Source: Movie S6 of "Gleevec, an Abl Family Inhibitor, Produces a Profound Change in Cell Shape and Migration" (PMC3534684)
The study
The authors treat NBT-II cells, a rat bladder carcinoma line, with Gleevec (imatinib), an inhibitor of Abl family tyrosine kinases. The cells are plated on collagen-coated substrates, where they migrate individually. The authors examine cell shape, migration, adhesion to the substrate, traction force and RhoA signalling.

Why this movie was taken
It looks at the cell's contacts with the substrate in a live Gleevec-treated cell; a companion movie shows an untreated control. Imaging is interference reflection microscopy with a 100× objective, in a single greyscale panel with no fluorescent marker. Dark areas are where the cell membrane lies closely apposed to the substrate, which the authors take as cell-substrate adhesions. Cells were generally incubated with the drug for 30 min before imaging and kept in it; the dose is not stated for this movie (20 µM in most experiments). Frames are 5 s apart, 61 frames, with a printed clock (min:s) from 00:00 to 05:00. No scale bar is visible.

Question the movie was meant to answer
Where are the close contacts between a Gleevec-treated cell and its substrate, what do they look like, and how do they behave over time?

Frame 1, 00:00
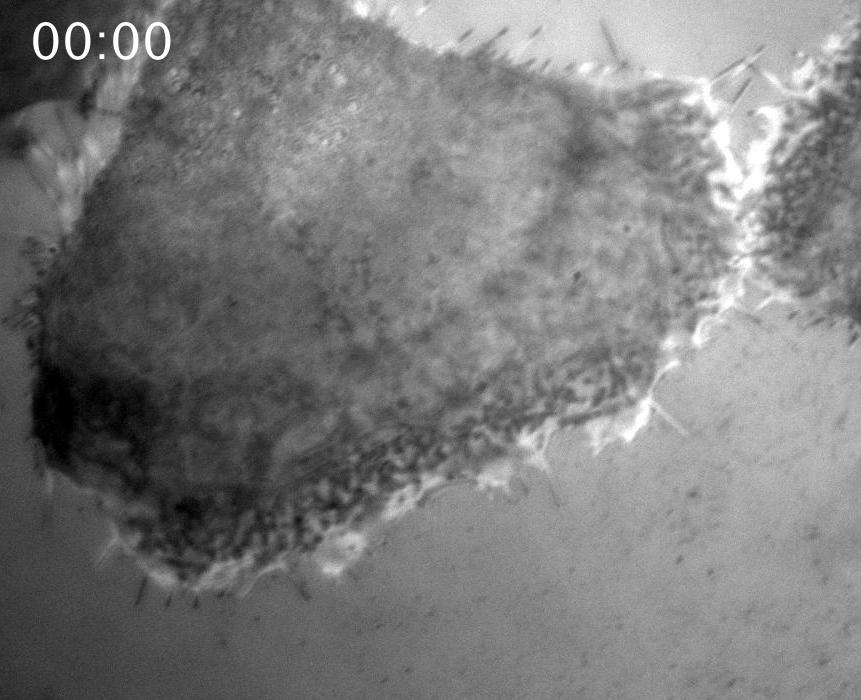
The NBT-II cell holds onto collagen through integrins, which couple the matrix to actin inside the cell. Crawling normally depends on making these attachments at an advancing margin, pulling on them with actomyosin, and releasing them elsewhere. Abl kinases influence actin assembly and Rho-family signalling in other cells, so inhibiting them with Gleevec could alter where adhesions form and how long they last. Here, close apposition of the ventral membrane to the substrate appears dark and wider separation generally brighter, so the contrast reports membrane distance, not adhesion proteins.

At this moment the cell is broadly spread, and its closest contacts are concentrated toward the periphery. Many small, closely packed dark spots and short streaks form a band just inside the lower margin and recur beside the neighbouring cell, whose own underside is similarly speckled. A larger dark patch at the left corner suggests a broad close contact, while most of the central underside is more diffuse grey. Bright folds along the free edge and at the junction with the neighbour are probably membrane raised off the collagen. Fine dark spikes beyond the margin are probably substrate-attached filopodia or retraction fibres. One frame cannot show whether the cell is advancing or its contacts are turning over.

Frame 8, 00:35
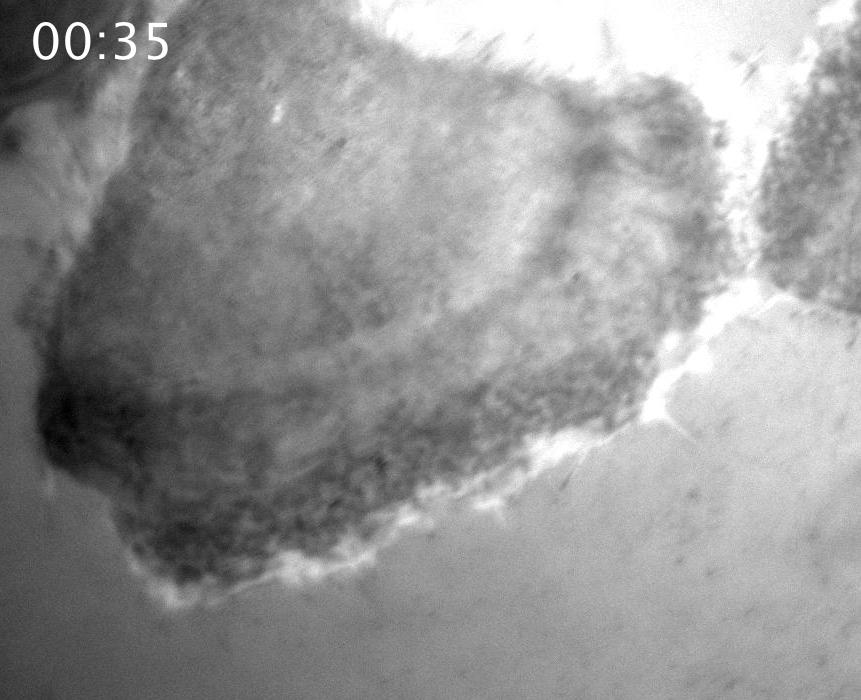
The cell is already moving: its free lower margin creeps outward while the upper part of its left flank draws in. The lower margin advances relative to fixed specks on the substrate, most clearly at the lower-left corner, where it reaches ground that earlier held only fine spikes. The raised folds along this edge change from separate lobes to a more continuous rim, as expected if actin-driven ruffles are repeatedly lifting and spreading; actin itself is not seen. Just above the left corner, the flank retreats past dark spikes lying on the collagen, so at least some of these are probably retraction fibres.

Behind the advancing rim, the speckled band of close contacts persists and seems to extend slightly with the edge, suggesting that new small attachments form beneath the advancing membrane. The broad close contact at the left corner also remains, so this adhesion lasts at least 35 s. Folds at the junction rearrange, but the two cells stay adjacent. Focus and overall brightness shift here, so individual spots cannot be followed, and the paler cell centre is not evidence of detachment.

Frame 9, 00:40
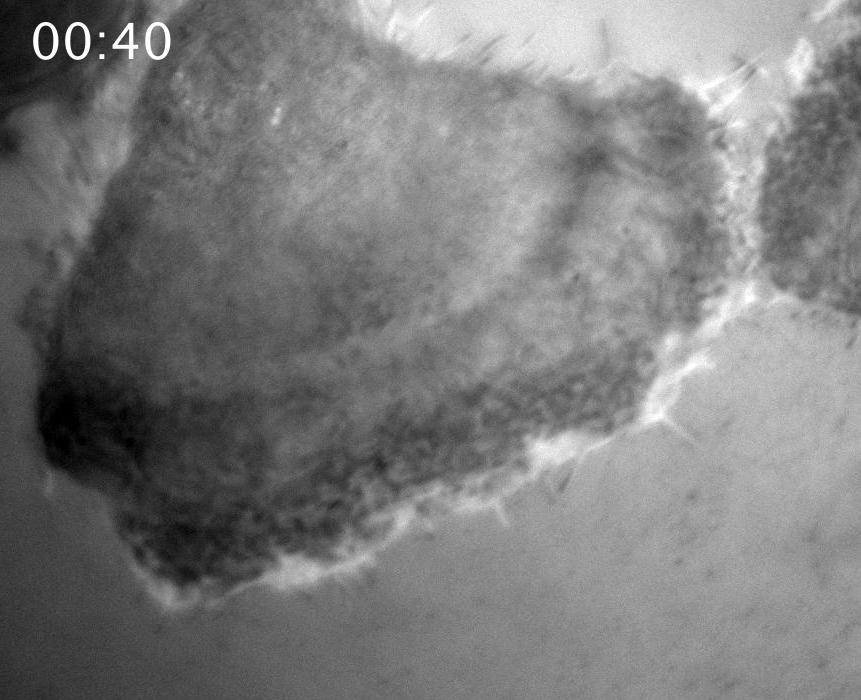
The cell's grip on the collagen holds essentially unchanged over these 5 s, while its raised edge membrane keeps remodelling. The broad contact at the left corner and the speckled band behind the lower margin stay in place, and the margin itself makes no clear advance. Any turnover of these contacts is therefore too slow or too fine to resolve in one interval. The overall darkening reflects a shift in brightness and focus, since bare substrate darkens too, so it does not mean that adhesion tightened.

Just below the junction with the neighbour, a rounded membrane fold becomes a more distinct finger, and a short spike farther along the margin looks sharper. Local actin assembly could reshape the membrane this quickly, though better focus may account for part of the difference. The strip between the two cells now resolves into bright and dark mottling, probably thin, uneven membrane lying at varying heights above the collagen; glare hid this at 00:35, so it need not be new.

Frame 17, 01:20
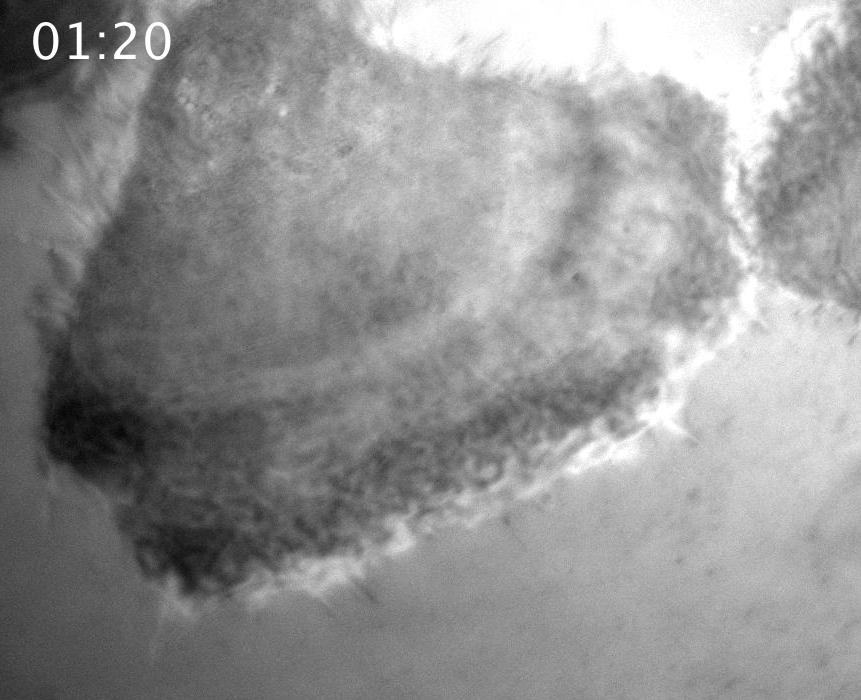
The treated cell is spreading into the strip beside its neighbour while holding most of its existing grip. The facing margins draw together progressively, and by 01:00 the raised membrane between them is pinched to a narrow seam near its lower end. Speckled undersides now flank ground previously covered by uneven, lifted membrane, suggesting that this membrane settled onto the collagen and made new close contacts. Protrusion probably drives this, since neither cell's contacts visibly peel away there.

Below the junction, the membrane finger folds back into the rim by about 01:00, so it was a short-lived ruffle rather than a lasting extension. The lower margin creeps outward in its middle stretch, with the contact band following. The lower-left tip holds the ground it gained, and from about 01:10 a thin process becomes visible beyond it. This reaches collagen that the margin has not covered, so it is more likely a new filopodium-like extension than a fibre left behind.

The left flank keeps drawing in, and the outer edge of the broad corner contact moves slightly inward with it. The sudden brightening at 01:20 also affects bare substrate, so it does not show detachment.

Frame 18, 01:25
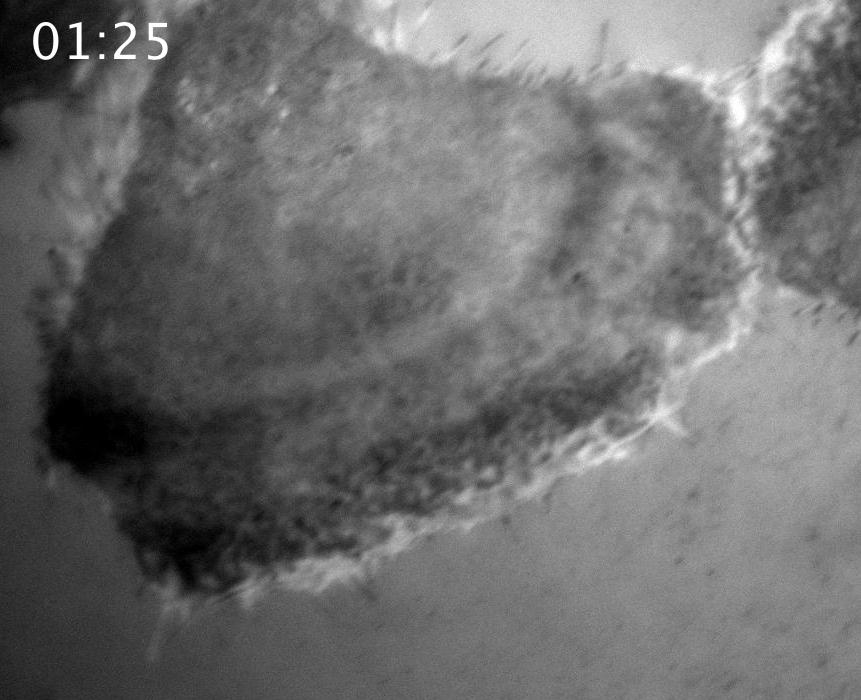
The cell keeps the same grip over these 5 s. The broad left-corner contact, the speckled band behind the lower margin and the outline of the cell all stay in place, so its close contacts neither slide nor disperse measurably on this timescale. The darker underside is not tighter adhesion, because bare collagen darkens too as brightness drops and focus sharpens.

The clearer view shows how the two cells meet. Fine dark strands cross the bright seam, probably thin processes or membrane edges lying close to the collagen between raised folds. Traces were already visible at 01:20, so they need not be new, and the seam is better read as an uneven, partly bridged gap than as a sealed junction.

Short dark streaks also stand out beyond the cell's upper margin and the neighbour's lower margin. Their darkness fits filopodia or retraction fibres held near the substrate, but one interval cannot tell whether they are probing forward or left behind.

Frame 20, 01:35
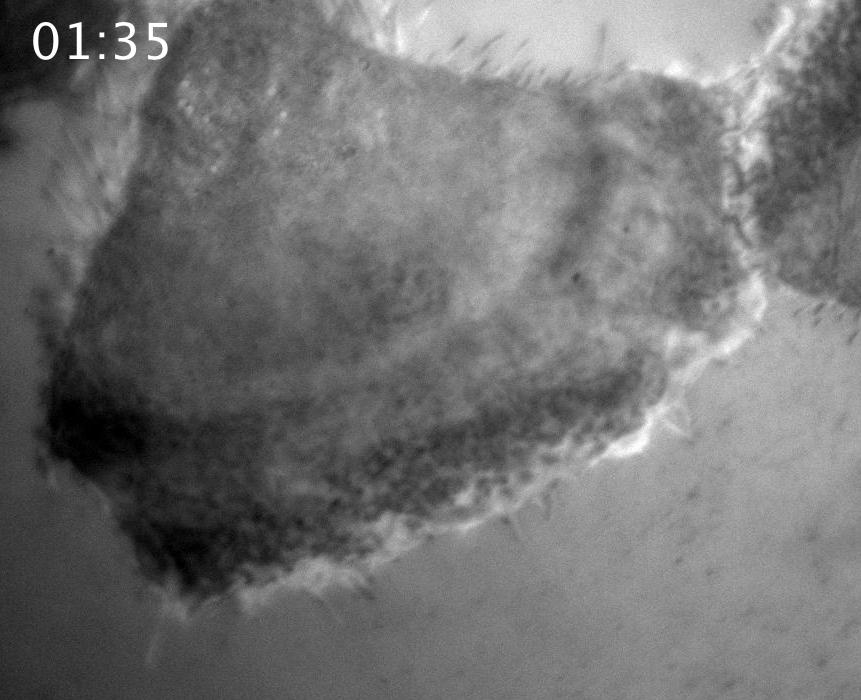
The cell pushes out a small lobe of membrane just below the junction while its established grip stays put. The margin there bulges onto bare collagen step by step through 01:30 and 01:35, beyond the line it held at 01:25. Its bright rim suggests the new membrane is still mostly raised, so protrusion probably runs ahead of close-contact formation. Local actin assembly is the likely driver, though actin is not seen.

Farther along the lower margin, the rim thickens into a bright fold by 01:30 and keeps it, and the neighbouring spike broadens into a small web-like flap. Short spikes also stand out beyond the middle of this margin, but sharper focus may contribute.

Dark strands in the seam change arrangement within 5–10 s, so this thin membrane is mobile, unlike the broad left-corner contact and the peripheral speckled band. These persist in place, although turnover of individual spots remains unresolved.

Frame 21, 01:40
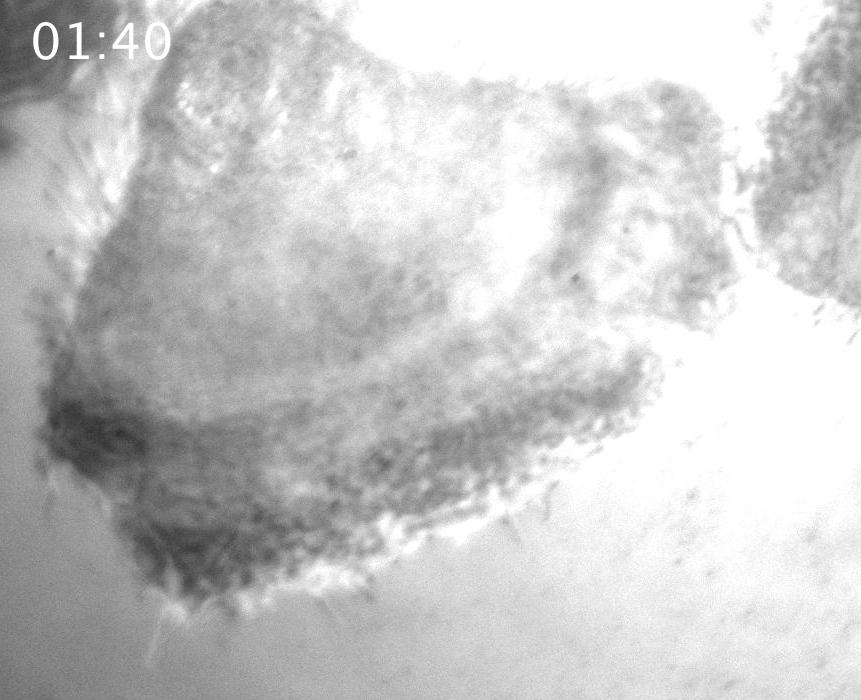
The cell's grip on the collagen again holds over these 5 s. The broad left-corner contact and the speckled band behind the lower margin keep their positions and extent, so the large-scale pattern of close contacts outlasts the ruffling of the rim. The outer part of the band now resolves into separate small dark spots reaching into the raised rim. This fits many small contacts rather than one continuous sheet, but sharper focus could reveal spots that were already there.

The thin fibre at the lower-left tip, the short spikes beyond the middle of the lower margin and the streaks below the neighbour also remain, so these fine processes neither retract nor extend clearly.

Illumination saturates the bare collagen and the rim near the junction, so the fate of the new lobe and web-like flap cannot be judged. Their disappearance is not evidence of retraction, nor does the paler underside show loosening adhesion.

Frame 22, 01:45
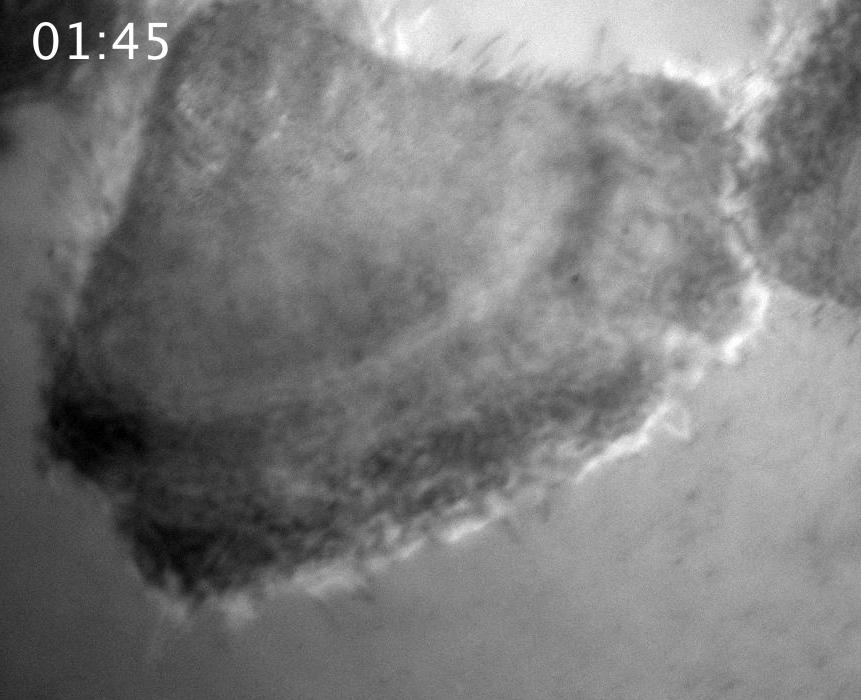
The cell has kept the protrusions hidden by saturation at 01:40, and its adhesive pattern is again unchanged. The lobe below the junction still bulges onto bare collagen behind a bright rim, so it has lasted about 10 s since 01:35 without collapsing. Farther along, the long raised fold also remains. The web-like flap beside it now appears as a small, bright-edged triangle with a grey interior and no dark spots beneath it. It is probably thin membrane lifted at its edges and not yet closely apposed to the collagen, though a looped fold around bare substrate would look similar.

The broad left-corner contact and the speckled band stay in place, so rim remodelling still leaves the main grip undisturbed. Their deeper darkness follows the overall dimming and does not show tighter adhesion. Short, roughly parallel streaks beyond the upper margin are visible again; these filopodia or retraction fibres were probably there throughout. The fainter lower-left fibre may simply be less sharply focused.

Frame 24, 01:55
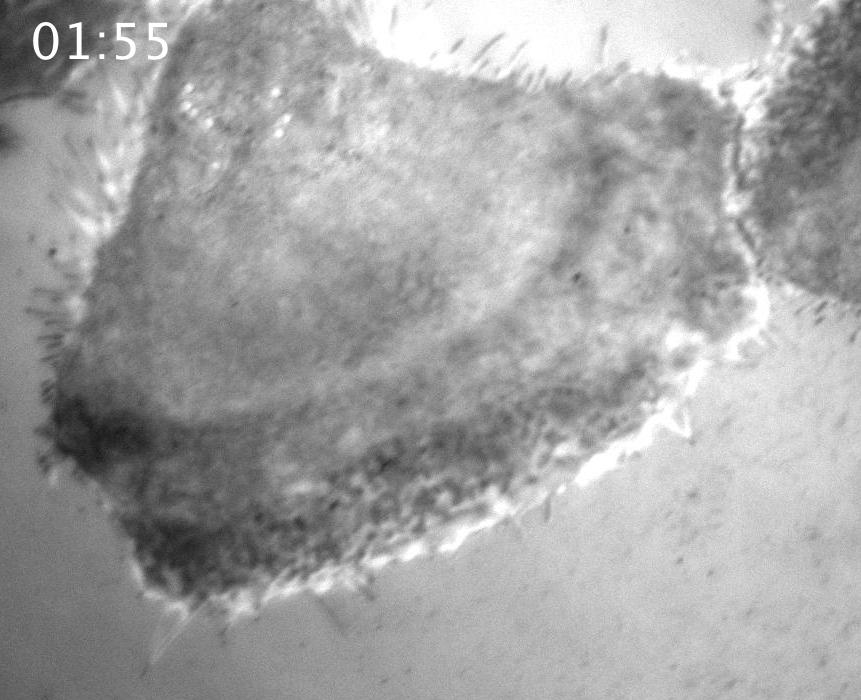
The cell keeps its main grip over these 10 s, and sharper focus shows that grip's fine structure. Behind the lower margin, the band resolves into many small, separate dark spots rather than long streaks, supporting numerous small contacts. Turnover of individual spots still cannot be judged through the focus change.

Short, nearly parallel dark spikes now stand out beyond the left margin, just above the broad corner contact. They are probably retraction fibres left attached as this side draws in, although filopodia would look similar and blurred traces were already present. The lower-left fibre is clear again, so its fading at 01:45 was loss of focus, not detachment.

Along the upper seam with the neighbour, a dark line appears by 01:50 and is more continuous at 01:55. Thin edges of the two cells may be settling into closer alignment there, but focus contributes. The lobe below the junction persists, now fringed by tiny spikes, and the web-like flap stays sharply pointed.

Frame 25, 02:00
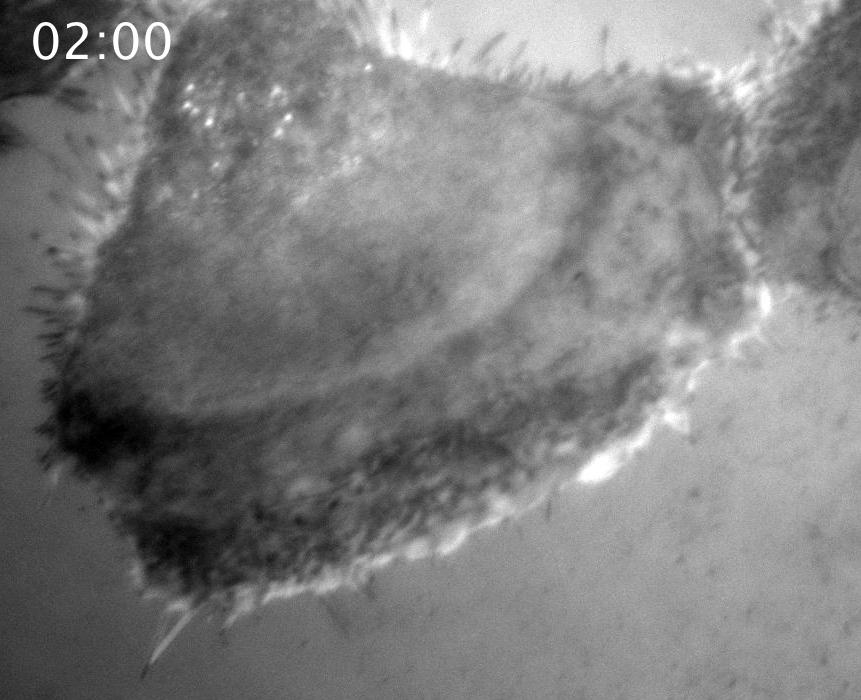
The treated cell keeps its main grip through another 5 s. The broad left-corner contact and the speckled band behind the lower margin hold their positions, and the outline barely moves. Their extra darkness accompanies dimming of the bare collagen, so it does not show stronger adhesion.

Along the seam with the neighbour, the dark line now looks fainter and broken into short, oblique segments. This weakens the earlier suggestion that the edges were settling into alignment: either the thin membrane shifted again, or the focus change blurred a line that is still there. The lobe below the junction keeps its place, although its raised rim looks thinner; that could be early settling onto the collagen, but dimming would look similar.

The lower-left process now has a bright shaft and a dark outer end, consistent with a slender process suspended along its length and held near the collagen at its tip. That tip lies beyond any ground the margin has covered, so extension still fits better than retraction. Focus affects this contrast too, so new lifting cannot be inferred.

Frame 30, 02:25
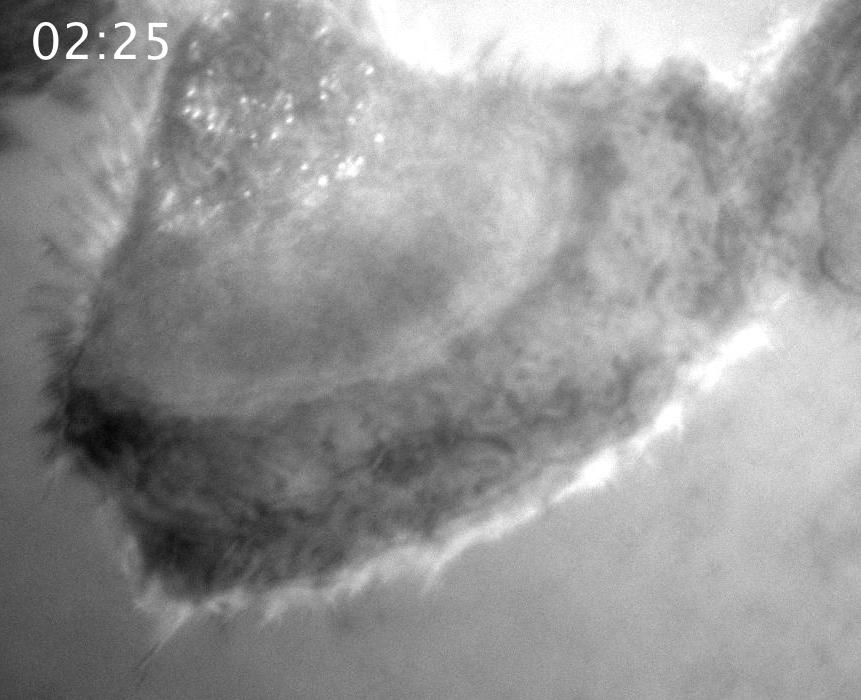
The cell keeps reshaping its free rim while its left corner begins to draw in more clearly. In the middle of the lower margin, a small corner of raised membrane forms by 02:05–02:10, then sharpens into a curved spike reaching onto bare collagen by 02:20. It is still there at 02:25, though blurred. Its brightness suggests a ruffle edge or filopodium held above the substrate, probably pushed out by actin, with no close contact visible beneath it yet. Nearer the junction, the lobe and folds merge into a smoother, more continuous rim, and the web-like flap loses its sharp point, so the flap was temporary.

At the left corner, the outer edge of the broad contact, especially its lower part, shifts inward while the spikes beyond it stay where they were, as expected of a retreating margin leaving attached fibres. The contact is being given up from its outer side rather than held in place.

The bright seam with the neighbour fades into grey mottling from about 02:15. The facing membranes may be settling or overlapping, but focus is drifting upward into the cell, as the sharper internal granules show, so closure is unproven. That drift also explains the softened spots. The band behind the margin persists.

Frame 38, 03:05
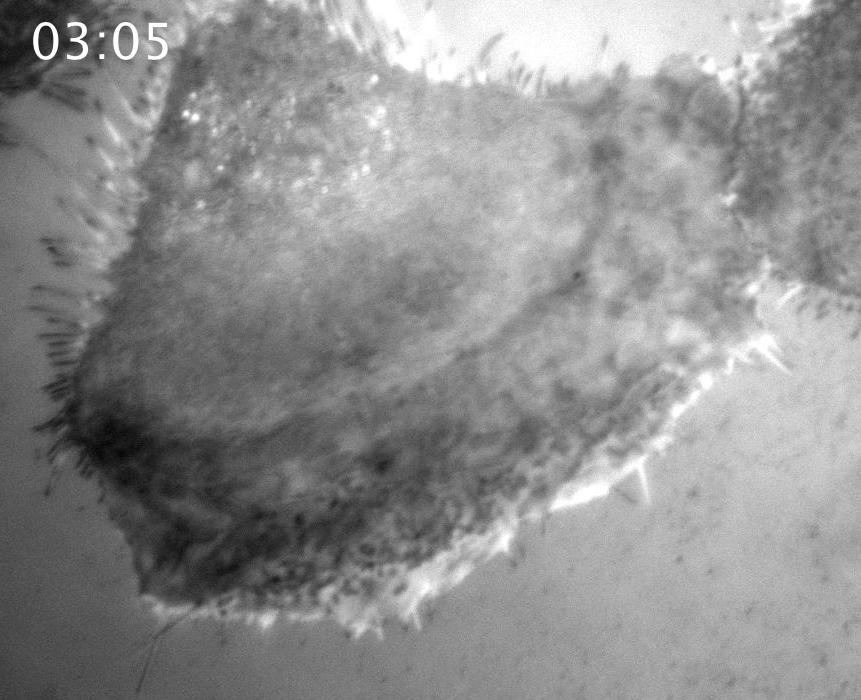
The cell advances the middle of its lower margin and probably adds new attachments beneath it. By 02:40 the curved spike there is absorbed into a broad, folded ruffle, which spreads outward through 03:00, so the spike marked the start of a wider protrusion, probably driven by actin. Separate dark spots at 03:05 occupy ground that lay under the raised rim at 02:25, suggesting that membrane settled and made close contacts behind the edge. Focus returns to the substrate only at 03:05, so the timing of each contact is unknown.

Farther toward the junction, a spike present since 02:40 lengthens, and several more fringe the corner. The seam is now a narrow, beaded line: the cells lie close, but raised gaps remain. The left flank retreats further, and at 03:05 the broad corner contact is visibly smaller than when last in sharp focus near 02:00. Its attached spikes keep their positions and are exposed over more of their length, which supports retraction fibres. Wavy dark lines seen earlier vanish at this focus, so they were probably internal organelles or filaments, not adhesions.

